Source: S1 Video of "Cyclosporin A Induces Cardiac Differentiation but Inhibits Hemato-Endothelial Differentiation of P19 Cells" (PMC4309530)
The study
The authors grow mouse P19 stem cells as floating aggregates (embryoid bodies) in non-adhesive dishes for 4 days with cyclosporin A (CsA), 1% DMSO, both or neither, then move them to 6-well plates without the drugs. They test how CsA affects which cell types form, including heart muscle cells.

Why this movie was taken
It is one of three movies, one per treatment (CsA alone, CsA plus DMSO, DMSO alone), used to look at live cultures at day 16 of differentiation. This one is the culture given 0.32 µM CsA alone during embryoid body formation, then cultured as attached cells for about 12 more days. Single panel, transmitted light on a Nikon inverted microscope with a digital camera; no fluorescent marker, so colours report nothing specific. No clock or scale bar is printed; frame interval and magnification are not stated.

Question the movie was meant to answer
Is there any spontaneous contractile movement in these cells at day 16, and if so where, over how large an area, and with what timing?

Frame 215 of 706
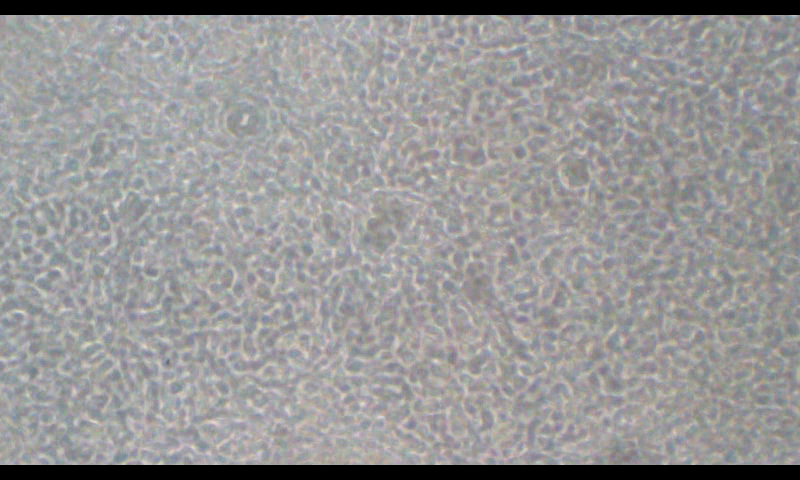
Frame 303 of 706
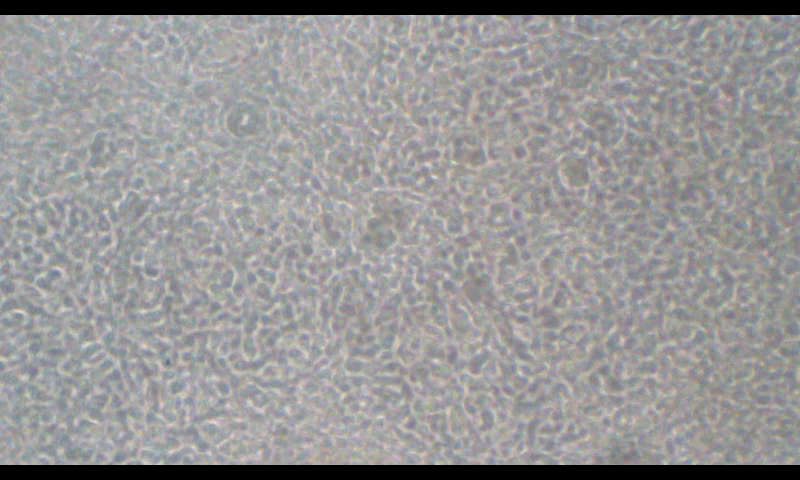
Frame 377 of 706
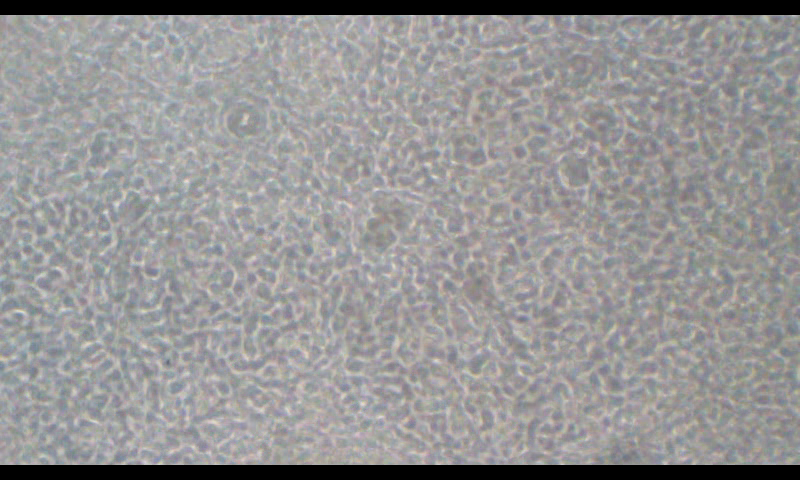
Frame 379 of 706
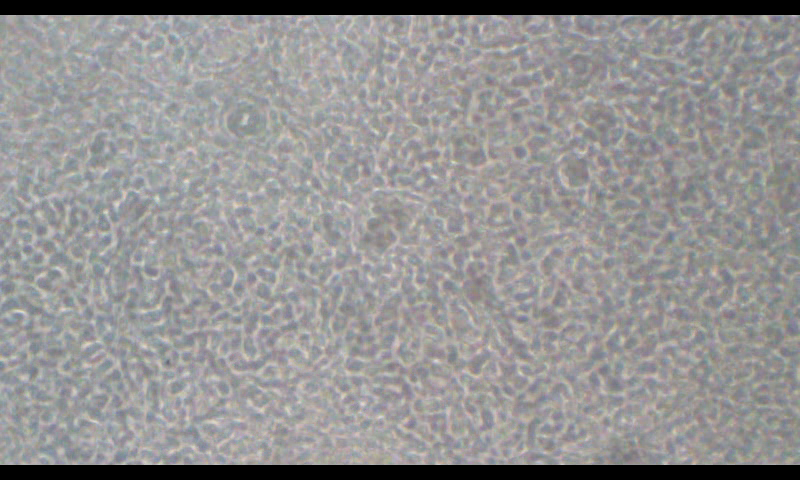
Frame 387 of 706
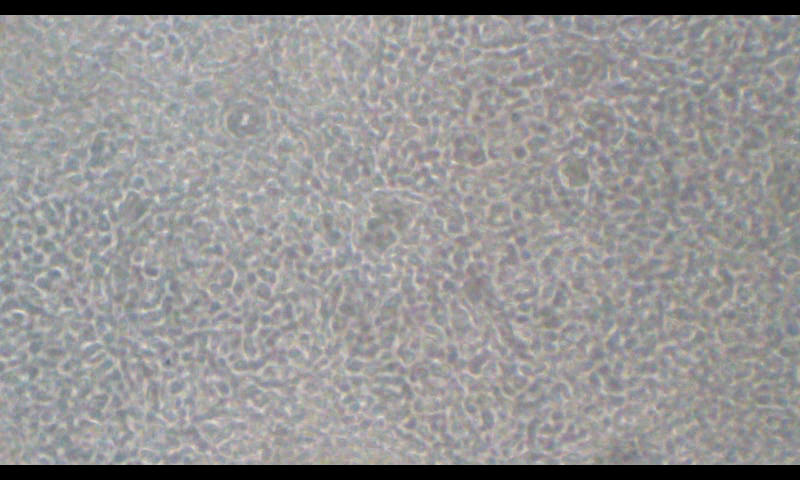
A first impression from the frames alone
Lower cluster's beating speeds up and then slows, like one bout of activity. Taking the beat times in the notes (201, 245, 299, 341, 369, 389, 417, 449, 481, 571, 627), the intervals are 44, 54, 42, 28, 20, 28, 32, 32, 90 and 56 frames, after about 200 silent frames. Intervals shorten to a minimum near frame 389 and then lengthen. The notes call this intermittent firing, but its ordering suggests a warm-up and cool-down envelope. Known: automatic foci can accelerate and slow gradually. Inference: slow calcium loading, drifting membrane potential or a falling entrance barrier could make a marginal pacemaker cross threshold for one episode. Only one episode is recorded.

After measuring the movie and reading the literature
Stop-start beating in small heart-cell patches
In two of three movies one patch of stem-cell-derived heart muscle paused for long stretches while neighbouring patches kept beating, but a smooth speed-up and slow-down was seen only once and may be chance.

The stronger reading, one organised bout with a warm-up and a cool-down, did not pass its tests. The two bouts of a similar patch in the sister movie S2 show no such ordering (0 of 2; every statistic p at least 0.199). A simple model in which a patch fires at random after a dead time also produces pauses as long as those seen often enough (p=0.22 in S1, 0.15 in S2). My earlier figure of 1 in 10,000 for the opening silence depended on leaving that silence out of the fit; with it included the value is about 0.02.

The observation itself is sound. All 11 of the reader's beats are present and no other beat of ordinary size is. Each exceeds 10 standard deviations; quiet stretches reach 2.6. Slight residual movement in the quiet patch is larger than in most control areas, so tiny activity is not excluded. Beats are nearly equal in size, slightly weaker after the shortest interval. The upper patch beats throughout, about every 22 frames, so drift, focus or lost frames do not explain the silence. Within S1 the intervals are ordered more smoothly than most shuffles (p 0.02 to 0.05), but the test was prompted by the data and the last two intervals run 90 then 56.

The pauses do recur. In the CsA plus DMSO movie, 1 of 4 rhythm regions beats once, pauses for 182 frames, beats seven times, pauses for 132, then beats seven more times. In the DMSO movie I found one common rhythm and no separate stop-start patch. In all, 2 of 7 regions show long pauses, in 2 of 3 movies.

In S1 the lower patch is not following the upper one: phases are spread and upper beats do not move it. In S2 one of three neighbours gives a weak phase preference (p=0.034), so isolation there is less certain. Restarts tend to follow long pauses of a neighbour, hinting at release from suppression, but this was noticed afterwards, fails for another neighbour and other settings, and disappears over all beats.

The source paper, in the passages read and Figs 1 and 3, reports when and in how many wells beating occurs, not rhythm. Stop-start firing of marginal pacemaker cells is known. What is seen is irregular beating with long pauses in two patches; what causes it is untested. I rate it an ordinary case, with the envelope probably chance.

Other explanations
1. Chance ordering of irregular intervals, one process throughout: FOR no repeat in 2 S2 bouts, one-state dead-time model fits S2 (KS p=0.31) and permits the long gaps, 11 uniformly random beats give a gap of 200 or more 30% of the time; AGAINST S1 ordering p=0.02-0.05, S1 fit p=0.011. About 55% for the envelope.
2. Missed beats, drift, focus, frame faults: AGAINST detector scores, small smooth drift, neighbour normal; weak residual movement noted. Under 3% for ordinary-size beats.
3. Intermittent conduction from a neighbour: AGAINST in S1 phase spread (R=0.33, p=0.31) and no upper-triggered movement. FOR in S2, phase against the right-hand region gives R=0.47, p=0.034, one of three regions tested (others 0.31 and 0.57). About 10%; an unseen source cannot be excluded.
4. Release from overdrive suppression: FOR 2 of 2 S1 and 2 of 2 S2 resumptions follow or coincide with long pauses of one faster neighbour (p=0.0135, 0.023). AGAINST devised after seeing the data; 0 of 2 for the other S2 neighbour (p=1.0); depends on settings (S1 p up to 1.0); no effect over all beats (p=0.75, 0.53). About 10%.
5. Recovery from handling: FOR S1 silence is at the movie start; AGAINST the S2 focus beats at 21 and then pauses twice. About 10%.

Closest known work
Nearest opened: PMC13174630 (passages): rabbit sinoatrial cells that are dormant, slow or firing in irregular bursts with pauses. Same: stop-start firing of marginal pacemaker cells. Differs: isolated cells with electrical recording, not contracting P19 patches. What is left as new: only the description of such pauses in 2 P19 foci beside steadily beating neighbours. PMC8178324 (passages): video interbeat intervals of mouse and hES cardiomyocyte clusters, large fluctuation, overdrive suppression discussed; no bout envelope in passages read. PMC12900431 (passages): phase resetting and parasystole in hiPSC cardiomyocytes; imposed stimuli. PMC10717480 (passages): P19CL6 cardiomyocytes with pacemaker channels, 89 bpm at about day 14; no bouts in passages read. PMC9780451 (passage): model of dormant pacemaker communities. PMC6773847 (only references matched), PMC4710702 and PMC4575154 opened, no matching passage. PMC9091312 and PMC8997967: abstract openings only, not opened. Bursting rhythms in embryonic chick heart monolayers are recalled from memory, not found by the searches: a lead only.

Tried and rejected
Missed beats (none of ordinary size). Build-up of small movements before onset: silent-epoch fluctuation above most controls but equal to later quiet. Phase locking to the upper cluster (none). Shared rate drift of the two clusters (Spearman 0.02). Claim that the first silence has p about 1e-4: holds for lognormal and gamma models fitted without the silence, but weakens to 0.024 (uniform), 0.0095 (Poisson; both) and 0.021 (dead-time model fitted with the silence), so it was withdrawn. Envelope in S2: rejected. Independent intermittent focus in S3: none found after removing the common rhythm; its apparent 70-frame gap holds two weaker beats at 459 and 483. Slow change of resting shape: confounded by drift. Not testable: seconds (frame rate unstated), calcium, voltage, drugs, longer recording.

